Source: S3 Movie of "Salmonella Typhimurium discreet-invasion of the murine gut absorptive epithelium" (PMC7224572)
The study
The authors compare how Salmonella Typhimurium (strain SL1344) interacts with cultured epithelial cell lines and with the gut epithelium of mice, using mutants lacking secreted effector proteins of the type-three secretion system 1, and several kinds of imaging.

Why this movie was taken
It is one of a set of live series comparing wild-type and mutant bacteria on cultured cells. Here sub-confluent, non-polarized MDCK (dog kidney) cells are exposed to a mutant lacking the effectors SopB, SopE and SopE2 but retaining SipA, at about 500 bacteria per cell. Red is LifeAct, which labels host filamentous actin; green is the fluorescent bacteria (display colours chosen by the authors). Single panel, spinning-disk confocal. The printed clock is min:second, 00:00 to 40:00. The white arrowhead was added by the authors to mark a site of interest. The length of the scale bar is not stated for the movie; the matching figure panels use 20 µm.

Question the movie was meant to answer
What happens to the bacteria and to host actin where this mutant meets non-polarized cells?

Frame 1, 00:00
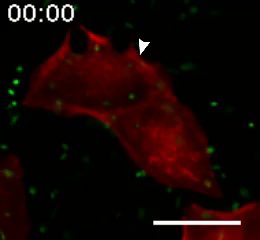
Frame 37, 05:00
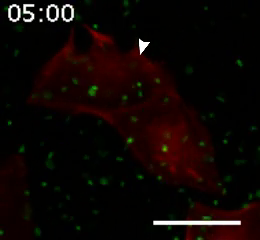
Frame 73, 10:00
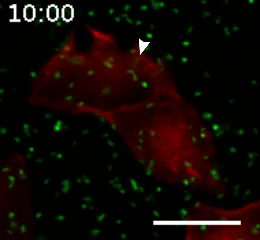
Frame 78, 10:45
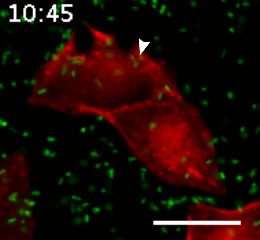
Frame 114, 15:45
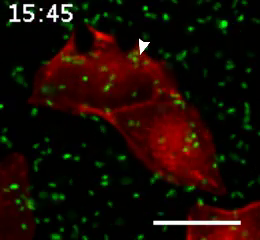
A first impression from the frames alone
Bacteria stay at two host-edge sites for most of the movie with no ruffle or actin collar. Seen: faint bacterial signals at both sites early in the movie become compact groups that are still there at 40:00. Neighbouring bacteria turn over within seconds, and LifeAct shows no ruffle or distinct collar at either site. Known: this mutant lacks the main ruffle inducers but keeps SipA, which binds and stabilizes actin filaments. Inference: this could be discreet entry, stable docking, or a mixture. A member lost after minutes argues that at least some were outside. Lasting retention without visible actin remodelling is the most direct answer the movie gives, and the fate of these bacteria is its main open point.

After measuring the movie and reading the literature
Bacteria settle at two ruffle-free cell-edge sites
Salmonella lacking its main ruffle-inducing proteins stays for many minutes at two spots near the edge of one host cell without raising a large actin ruffle, but the authors' own end-point staining shows one bacterium there protected from antibody (apparently inside) while the others visible in the stained image still appear to be outside.

What cannot be tested comes first. There is no live movie of secretion-dead or sipA-minus bacteria, no z-stack and no separate LPS channel for the row, so neither the cause of retention nor a role for SipA is established. Everything below concerns two sites on one cell.

Motile Salmonella sweep over the cells: away from the sites, 92% of bacterial signals at a pixel last one frame. Against that traffic both sites stand out. Faint signals from the first two minutes become resolved rods, and in the second half both sites hold occupied pixels in every frame against at most about 12% elsewhere on the cells. The early signals are too dim to show that the same individuals stay, and the arrowhead group loses one of three members near 35:45-36:30 and later gains one.

No expansive ruffle forms at either site, while wild-type ruffles in S1 are easily found. The stronger claim, no actin change, holds at the arrowhead bacteria only. Beside the row, LifeAct rises from about 1.1 to 1.67 of the cell mean near 10 min and then falls, more than at 99% of the upper cell, and bleed-through cannot explain it. It sits off the bacteria and partly pre-dates the group. Whether bacteria cause it is untested; a thin cup is also beyond this 20x movie.

The reader left discreet entry, docking or a mixture open, and called the bacteria's fate the movie's main open point. The paper answers it. Fig 4C shows the same cells fixed and stained for surface LPS before permeabilization. At the arrowhead one of two bacteria is LPS-positive and its neighbour nearly negative, the authors' entry event. What remains at the row looks LPS-positive, and fewer bacteria are seen than at movie end, by wash-off or focal plane. So a mixture is best supported, with most of the visible bacteria outside. Persistence alone is not evidence of entry.

The source states ruffle-less entry outright: S3 caption and Fig 4D-E, 7 of 7 events in non-polarized MDCK; S6, 24 of 24 in polarized MDCK. S5 repeats persistence for one marked bacterium. S2 Fig shows that sipA alone is dispensable for wild-type-background invasion of non-polarized MDCK. Ruffle-less entry of this genotype in HeLa, irreversible docking and long surface lingering on enteroids were all found in papers I opened. What is left is one unremarked row with a weak actin rise in one cell. The finding is sound in outline, overstated on actin at the row, and already in the paper.

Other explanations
1) All persistent bacteria entered discreetly: contradicted by LPS-positive bacteria at both sites; <3%. 2) All are merely adherent and the LPS-low one is shielded by its neighbour or half enclosed: its touching neighbour stains strongly, which argues against general stain failure, but shielding stays possible; ~12%. 3) Local actin response missed by the reader: no expansive ruffle, but a transient ~1.5-fold LifeAct rise beside the row at about 10 min is real in the pixels. Bacterial cause about 20%, ordinary edge-actin change or early shift/focus about 80%; compatible with the main explanation. 4) Artefact (fixed pattern, bleed-through): excluded, since signals resolve into rods, rearrange, and the arrowhead pair is found again in the fixed image; <2%. 5) Trapping by cell-edge shape: plausible from near-surface swimming; may set site choice; untested here.

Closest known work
Nearest: PMC7224572 (source, opened): same cell, same arrowhead site, same conclusion. PMC5023170 (opened): same genotype enters HeLa without ruffles and does not help others in; four-effector mutant still docks. Differs: HeLa, population assays. PMC3406100 (opened): TTSS-1-mediated irreversible docking at topological obstacles; longest observed stop of the four-effector mutant 280 s in 5-min movies. Differs: HeLa, short movies. PMC8805028 (opened): wild type lingers outside on enteroid monolayers, median ~30-40 min before entry among those that invade, lingering independent of TTSS-1. Differs: wild type, primary epithelium. PMC3019867 could not be opened. Left as new: only the minutes-long residence of apparently extracellular mutants at one unremarked row, with a LifeAct rise beside it, in 1 cell.

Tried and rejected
Fixed pattern, lateral drift and repeated frames as causes of persistence. First ruffle metric invalid (dark frame 75 over an unsmoothed reference), replaced in checks. Compression bleed as the cause of the red band beside the row: rejected, green there is only 12 counts. Rise in the arrowhead box as a response to bacteria: rejected, it lies at the cell edge, away from the bacteria. Reading the row as entered: rejected by Fig 4C.

